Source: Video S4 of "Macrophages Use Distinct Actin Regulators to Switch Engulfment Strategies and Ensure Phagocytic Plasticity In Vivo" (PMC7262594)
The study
The authors film macrophages clearing dead cells in living Drosophila embryos, and compare controls with mutants in regulators of the actin cytoskeleton to learn which ones engulfment depends on.

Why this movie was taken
To challenge mutant macrophages with a large corpse at a known place and time, a single epithelial cell on the ventral side of a stage 15 embryo was irradiated with a 405 nm laser (about 40 s) to kill it. The asterisk marks the targeted cell. The embryo is a scar mutant; SCAR (also called WAVE) activates the Arp2/3 complex, which builds branched actin. Red is mCherry-moesin, an F-actin probe expressed throughout the embryo; its signal also collects in corpses that macrophages have already taken up. Green is LifeAct-GFP, marking F-actin in macrophages only. Panels, left to right: red, green, merge. Spinning disc confocal, maximum projections, one image every 15 s; the clock (min:s) runs from -00:40 to 49:45. Scale bar 10 µm.

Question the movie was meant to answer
How do macrophages lacking SCAR respond to a newly killed epithelial cell nearby, and what do their shape and actin do over time?

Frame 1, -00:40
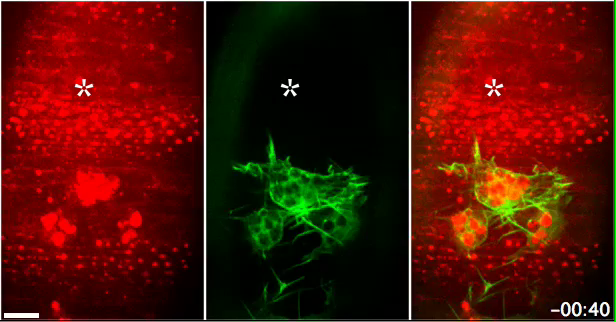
Drosophila macrophages (hemocytes) patrol the space beneath the ventral epidermis, where they crawl and engulf dying cells. In wild-type macrophages, SCAR drives Arp2/3 to build branched actin, which spreads broad lamellipodia; similar networks are thought to shape phagocytic cups. Without SCAR, macrophages must rely more on linear actin, probably assembled by formins or Ena, and on contractility. Killing one epithelial cell tests whether they can still detect, reach and engulf a large corpse.

The epidermis is still intact at the target. Its moesin-labelled puncta form bands across the ventral surface, probably the actin-rich precursors of denticles, and the target sits at the edge of one band. About three macrophages lie clustered nearby, the closest extending a spike to about 15 µm from the marked target. Their LifeAct shows narrow spikes and long straight bundles converging on a bright focus between the cells, with little of the smooth, sheet-like lamellipodium expected of wild type.

These macrophages are already loaded: LifeAct outlines rounded vacuoles, many filled with mCherry-moesin from earlier corpses. So loss of SCAR has not abolished uptake. In other work, scar mutant macrophages become engorged with undigested corpses, and blocking apoptosis rescues their lamellipodia and partly their motility [PMC4194352]. The load may therefore help explain the spiky shape and poor movement here.

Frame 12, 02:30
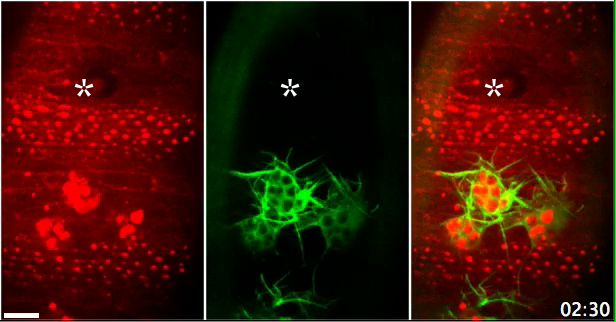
The irradiated epithelial cell has lost most of its mCherry-moesin signal: a dark disc about 9 µm wide is already there at 00:00, centred some 5 µm beside the marker. The 405 nm light probably bleached some of the probe, so the disc marks the hit but doesn't alone prove death. A tiny speck near the disc's centre appears at the same moment with signal in both channels and fades by about 02:15; it is probably autofluorescent laser damage, since no macrophage is near. The disc persists at 02:30, though its signal has risen from about half to three quarters of its surroundings.

The nearest macrophage hasn't advanced toward it. It keeps its long spike until about 00:45, then that spike shortens. Between about 01:15 and 02:00 its broad extension over the neighbour on the far side collapses, and LifeAct concentrates into thick bundles and a bright knot at that edge. Its corpse-filled body shifts about 5 µm, mostly sideways, and becomes more compact, while short spikes point in many directions.

This looks like contraction, probably myosin II pulling on linear bundles, so scar macrophages can still remodel actin within a minute. Whether the laser damage triggered this is unclear, since spikes were turning over throughout. The two flanking macrophages barely move.

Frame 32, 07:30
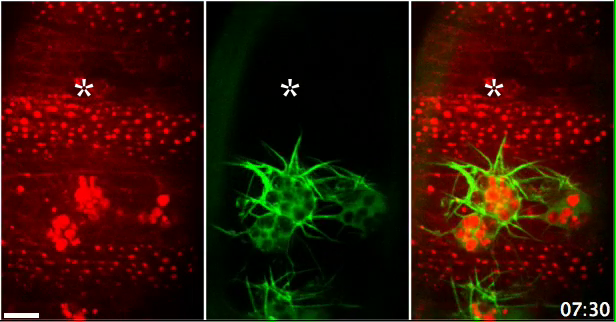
The wounded epidermis appears to be closing while the macrophages still haven't arrived. The target's dark area shrinks and flattens from 02:30, is a small spot by about 05:00 and has gone by 07:30. From about 03:30 a thin line of mCherry-moesin brightens along its margin and moves inward, as expected if F-actin gathers at the edge while the dying cell contracts and its neighbours draw in over it; recovery of bleached probe alone wouldn't give such a rim. The corpse itself isn't distinguishable, so its position beneath the epidermis is unknown.

The nearest macrophage dismantles its bright LifeAct knot between about 04:15 and 06:45 and rebuilds its actin as long bundles. From 05:00 it keeps a fan of spikes facing the target, reaching several micrometres further, yet its corpse-filled body drifts about 3 µm sideways. This could be sensing or chance, because spikes also extend elsewhere. Without Arp2/3-built sheets, spikes probably give reach with little traction.

The scar macrophages aren't immobile: one flanking cell moves its corpse load roughly 8 µm, mostly away from the central cell, and another enters from the far side.

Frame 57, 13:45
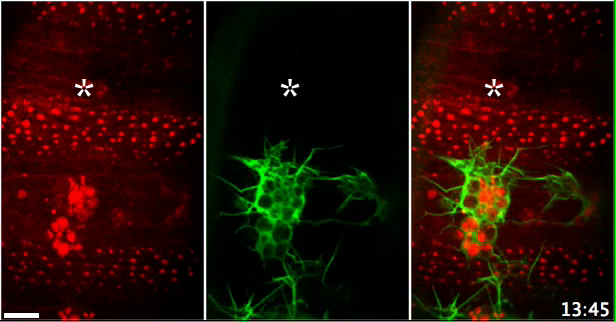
The scar macrophages keep rebuilding their actin but gain no ground on the dead cell. The nearest one withdraws its longest target-facing spikes between about 08:30 and 10:45. By 13:45 it has a ragged tuft of shorter spikes there, still roughly 15 µm from the target, while its corpse-filled body has shifted only 2-3 µm sideways. Its long bundles swing and fold inward, and by 12:45 LifeAct is concentrated along the body's flanks. This again suggests contraction of linear actin; without broad sheets to gain grip, extension and retraction probably cancel out.

One flanking macrophage thins into a loop of actin, joined to the central cell by slender processes. Its mCherry-moesin corpses fade mainly after 10:45, as its vacuolated body dims too, so it probably moved out of the imaged depth rather than suddenly digesting them.

The macrophage entering from the far side extends a branched process up to the cluster, so these cells can still reach out over long distances, in this case toward neighbours rather than the corpse.

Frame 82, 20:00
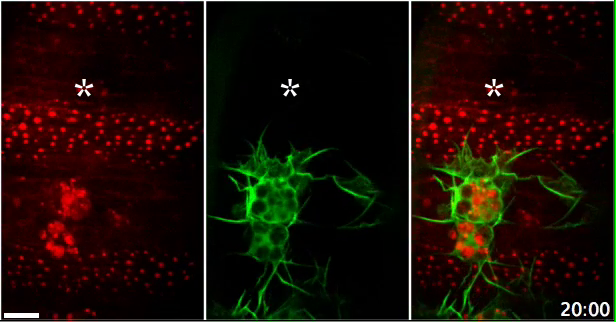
The nearest scar macrophage pushes its target-facing edge forward but fails to bring its body along. From about 15:45 thin, faint spikes repeatedly reach to about 8-12 µm from the marked target, and dim LifeAct mesh spans their bases. This mesh could be a weak branched network, built by leftover maternal SCAR or by WASp acting on Arp2/3, or simply spikes overlapping in the projection. It never spreads into a broad lamellipodium. Meanwhile the corpse-filled body shifts less than 3 µm, and sideways, so protrusion and body movement look uncoupled. Poor traction, the heavy load or attachment to neighbours could each explain that.

Contacts among the macrophages keep turning over. A long strand links the thinned flanking cell with processes near the rear cell around 16:45 and is gone by 18:00; the bridge to the central cell weakens by 18:00, then appears rejoined by 19:15-20:00.

LifeAct does form small closed shapes. A round gap about 3 µm wide opens in the target-facing mesh at about 16:45 and is gone by 17:30, and a ring about 4 µm wide lingers on the cell's flank from about 14:15 to 19:15. Either could be a small cup or just folded processes. None lies at the target, and the mCherry-moesin corpses remain in the same two clusters, so engulfment of the new corpse has not begun visibly.

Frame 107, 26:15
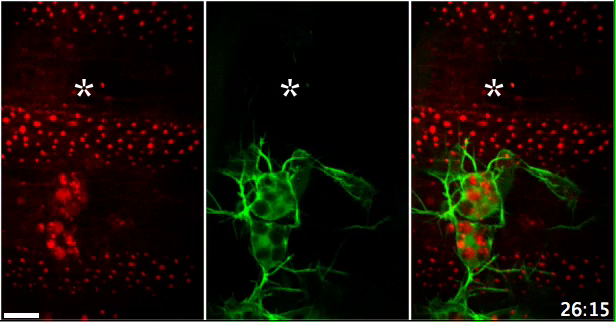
The nearest scar macrophage loses reach toward the dead cell while its actin coarsens. Its target-facing spikes and dim mesh, still broad at 22:00, fold into fewer, thicker, curved LifeAct bundles by 25:15. The front drops back to 15 µm or more from the target, leaving only faint sheet-like LifeAct on one side. Bundling and myosin pulling probably outpace new protrusion, as expected if branched assembly is weak.

From 23:15 this cell rounds up and a narrow gap opens between it and the rear macrophage, spanned at its edges by actin strands. The rear cell's far-side processes gather into one thick stalk, and the thinned flanking cell narrows into a cable joined to the central cell by an arch. The cluster therefore looks under tension, which might help hold the bodies in place; both corpse loads move little.

A small speck brightens from about 22:30, about 5 µm beside the marker and so close to the original centre of the irradiated disc. It gives signal in both the mCherry and GFP channels, as the speck there did just after irradiation, so autofluorescent debris from the laser hit is more likely than epidermal actin. A corpse remnant stays possible, but no macrophage touches it.

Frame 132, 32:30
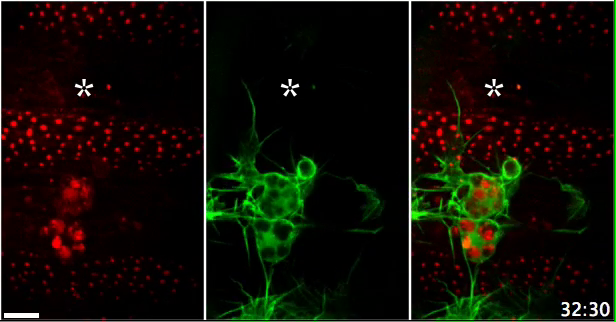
The scar macrophages' actin is again highly dynamic, with no engulfment of the target. The nearest cell regains a dim LifeAct tuft on its target-facing side, and by 32:30 a spike of roughly 18 µm rises from it. A detached length of LifeAct lies along the same path at 28:45, is lost, returns faintly at 31:00 and joins the tuft by 32:00, so much of the spike was probably moving in and out of the imaged depth rather than growing within a minute. It passes to one side, never closer than about 10 µm to the marked target, more like unguided exploration than homing. The body doesn't follow.

On this cell's shoulder, a dim rounded process becomes a bright LifeAct ring about 6 µm across by 30:30. It could be an actin-coated vacuole, a cup around unlabelled material or a curled protrusion. It lies about 20 µm from the target and lacks clear mCherry-moesin, so it isn't evidence of uptake of this corpse.

Faint LifeAct filaments also appear from about 31:00 on the opposite flank of the target. LifeAct labels only macrophages here, so a second macrophage, its body unseen, is probably probing there.

The gap between the two loaded cells closes by 28:15. The flanking cable thins into a wavy strand and the rear stalk also thins, suggesting that tension on the cluster has eased; yet the bodies shift only about 2 µm, so tension alone probably wasn't holding them.

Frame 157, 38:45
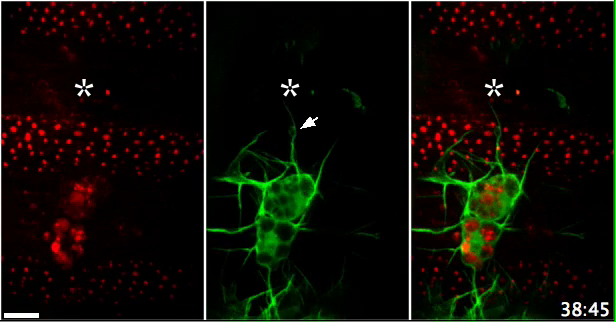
The nearest scar macrophage sends its closest probe yet toward the dead cell. The earlier side-directed spike bends and folds back between about 33:00 and 34:30, and from about 35:00 a new process rises from the shoulder that carried the LifeAct ring. By 37:30-38:45 this process is about 20 µm long, its faint tip some 4-5 µm from the marker but about 9 µm from the bright speck at the hit site. A small LifeAct swelling at the arrow, about 12 µm from the target, encloses no clear mCherry-moesin cargo and could be a tiny cup, a loop or a fold. The direction fits sensing, but earlier spikes missed, so chance remains possible.

A second macrophage, its body unseen, is active on another side of the target. Its thin LifeAct filament, faint until about 36:45, bends and thickens into a crescent about 7 µm long by 38:45, its near end about 9 µm from the speck. It could be part of a cup at a corpse lying deeper, or a curled protrusion.

The bright shoulder ring remains a protruding lobe at 35:00 and ends as a rounded, mCherry-moesin-poor compartment within the body outline by about 36:45. That favours an actin-coated vacuole or curled lobe being drawn in over a cup in the act of engulfing.

The dim mesh gives way to long linear spikes, while the corpse-filled body shifts only 1-2 µm. Linear actin probably provides reach, but here it still does not pull the body forward.

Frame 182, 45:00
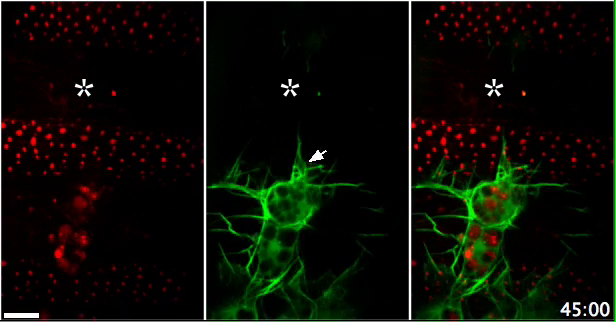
The nearest scar macrophage withdraws its closest probe and draws an actin-lined loop back with it, the best candidate so far for engulfment by a spike. The tip shortens from 39:00 and the LifeAct swelling closes into a ring about 3 µm across by about 39:30-40:00. The ring travels roughly 9-10 µm to the body at 1-2 µm/min, merging into a tuft by 45:00, while a thin spike remains beyond it. Persisting and moving as a unit, it looks less like a passing fold and more like a small phagosome reeled in by rearward actin flow or myosin. In a companion film of wild-type macrophages, filopodia enclose labelled corpses in similar stalked rings. Here the cargo is unproven: only fixed epidermal puncta overlap it. At most it holds a fragment.

The second macrophage's LifeAct crescent beside the target grows to about 8 µm, stays until about 43:00 and fades by 44:15. It never closes into a ring here, so an attempted cup, a curled process or a change of depth are all possible.

A vacuole in the rear cell carries a bright LifeAct coat for about a minute (39:00-40:00), resembling the phagosome actin flashes known from other cells. That cell's thick stalk splays into many linear bundles by 41:45. Both corpse loads move about 1-2 µm together with the overlying epidermis, so this is tissue drift rather than retreat.

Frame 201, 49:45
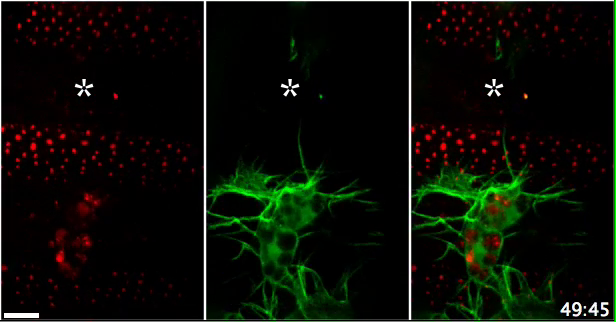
The scar macrophages end the movie still short of the dead cell, with no visible engulfment of it 50 minutes after irradiation. The nearest macrophage absorbs the actin-lined loop into its front edge by about 46:30, leaving a bright LifeAct knot that later flattens. No new mCherry-moesin cargo accompanies it, so uptake through the loop remains unproven.

This cell's target-facing spike shortens by about 4-5 µm by 46:30-47:15, then regrows as a thinner filament to within 10 µm of the target, while the corpse load moves little relative to the epidermis. On its far shoulder, straight bundles give way from about 47:45 to a feathery LifeAct patch about 10 µm wide. The patch is probably residual branched actin or densely packed spikes; it isn't directed at the target.

Beyond the target, dim LifeAct processes from another macrophage, its body out of view, extend to roughly 5-7 µm from the bright speck and brighten in the last minute. They form no ring or cup, so this shows a nearby macrophage's reach, not contact with the corpse.

Overall, linear protrusion persists but isn't converted into movement. Poor traction without SCAR fits, but so does the corpse load: blocking apoptosis partly restores motility in scar mutants [PMC4194352], so the two causes can't be separated here.

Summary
Embryonic macrophages detect and clear dying cells by coupling actin protrusion to movement and cup formation. Without SCAR, these macrophages extend mainly spikes and long bundles, while the corpse-filled body nearest the target moves only a few micrometres and never advances on it. At 00:00 the irradiated epidermal cell shows as a dark mCherry-moesin disc, which shrinks behind a bright margin and is gone by 07:30, suggesting that its neighbours close over it. The nearest macrophage contracts at about 01:15-02:00, fans spikes toward the target from 05:00, then repeatedly extends and withdraws. By 26:15 its LifeAct has coarsened into thick bundles and strands link the cells, consistent with contractile tension. From about 35:00 it sends out a process that grows to about 20 µm, its tip 4-5 µm from the marker, and about 9 µm from the speck at the hit site, by 38:45. A swelling on this process becomes a ring by about 40:00 and is drawn back to the body by 45:00. Meanwhile a second macrophage, its body unseen, forms a LifeAct crescent about 9 µm from the speck (38:15-43:00). At 49:45 the nearest macrophage still probes with a thin filament, but has neither reached the target nor visibly engulfed the whole dead cell.

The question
Largely answered for behaviour. The scar macrophages stay active for 50 minutes and change shape through linear protrusions, bundling and retraction, but no broad lamellipodium carries them to the dead cell (07:30, 26:15, 49:45). In the study's companion control film, macrophages that also contain corpses reach the target within about 2-4 minutes, cover it by about 7 minutes and later show a large LifeAct ring there. So the failure to advance differs from that control, though this is one film of each and the starting positions differ. The 38:45-45:00 sequence suggests that a spike can form a small phagosome and reel it in, like the stalked rings around corpses in the companion wild-type film. Its cargo is unproven, and missing mCherry-moesin doesn't exclude uptake because irradiation probably bleached the target. Directed sensing is uncertain, since spikes extended elsewhere too. Whether the cause is lost branched actin or the load is open: scar mutant macrophages engorge with undigested corpses, and blocking apoptosis partly restores their motility [PMC4194352].

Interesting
1. The ring drawn in along a spike (38:45-45:00) could be a cup built from linear actin and pulled in by retrograde flow or myosin. Moderate to high confidence that it is one moving structure; low to moderate that it holds corpse material. Test: label the target with a bleach-resistant marker of another colour or a phosphatidylserine probe, and remove Ena or formins in scar mutants.

2. The LifeAct crescent beside the target (38:15-43:00) could be part of a cup made by a second macrophage on a deeper corpse, or a curled process. Low confidence. Test: image in 3D with the target labelled, following every macrophage around it.

3. A vacuole in the rear cell gains a LifeAct coat for about a minute (39:00-40:00). This could be a phagosome actin flash without SCAR, perhaps linked to stalled maturation in these loaded cells. Low to moderate confidence, from one event. Test: image with Rab7 and acidification reporters, and compare mutants with few corpses.

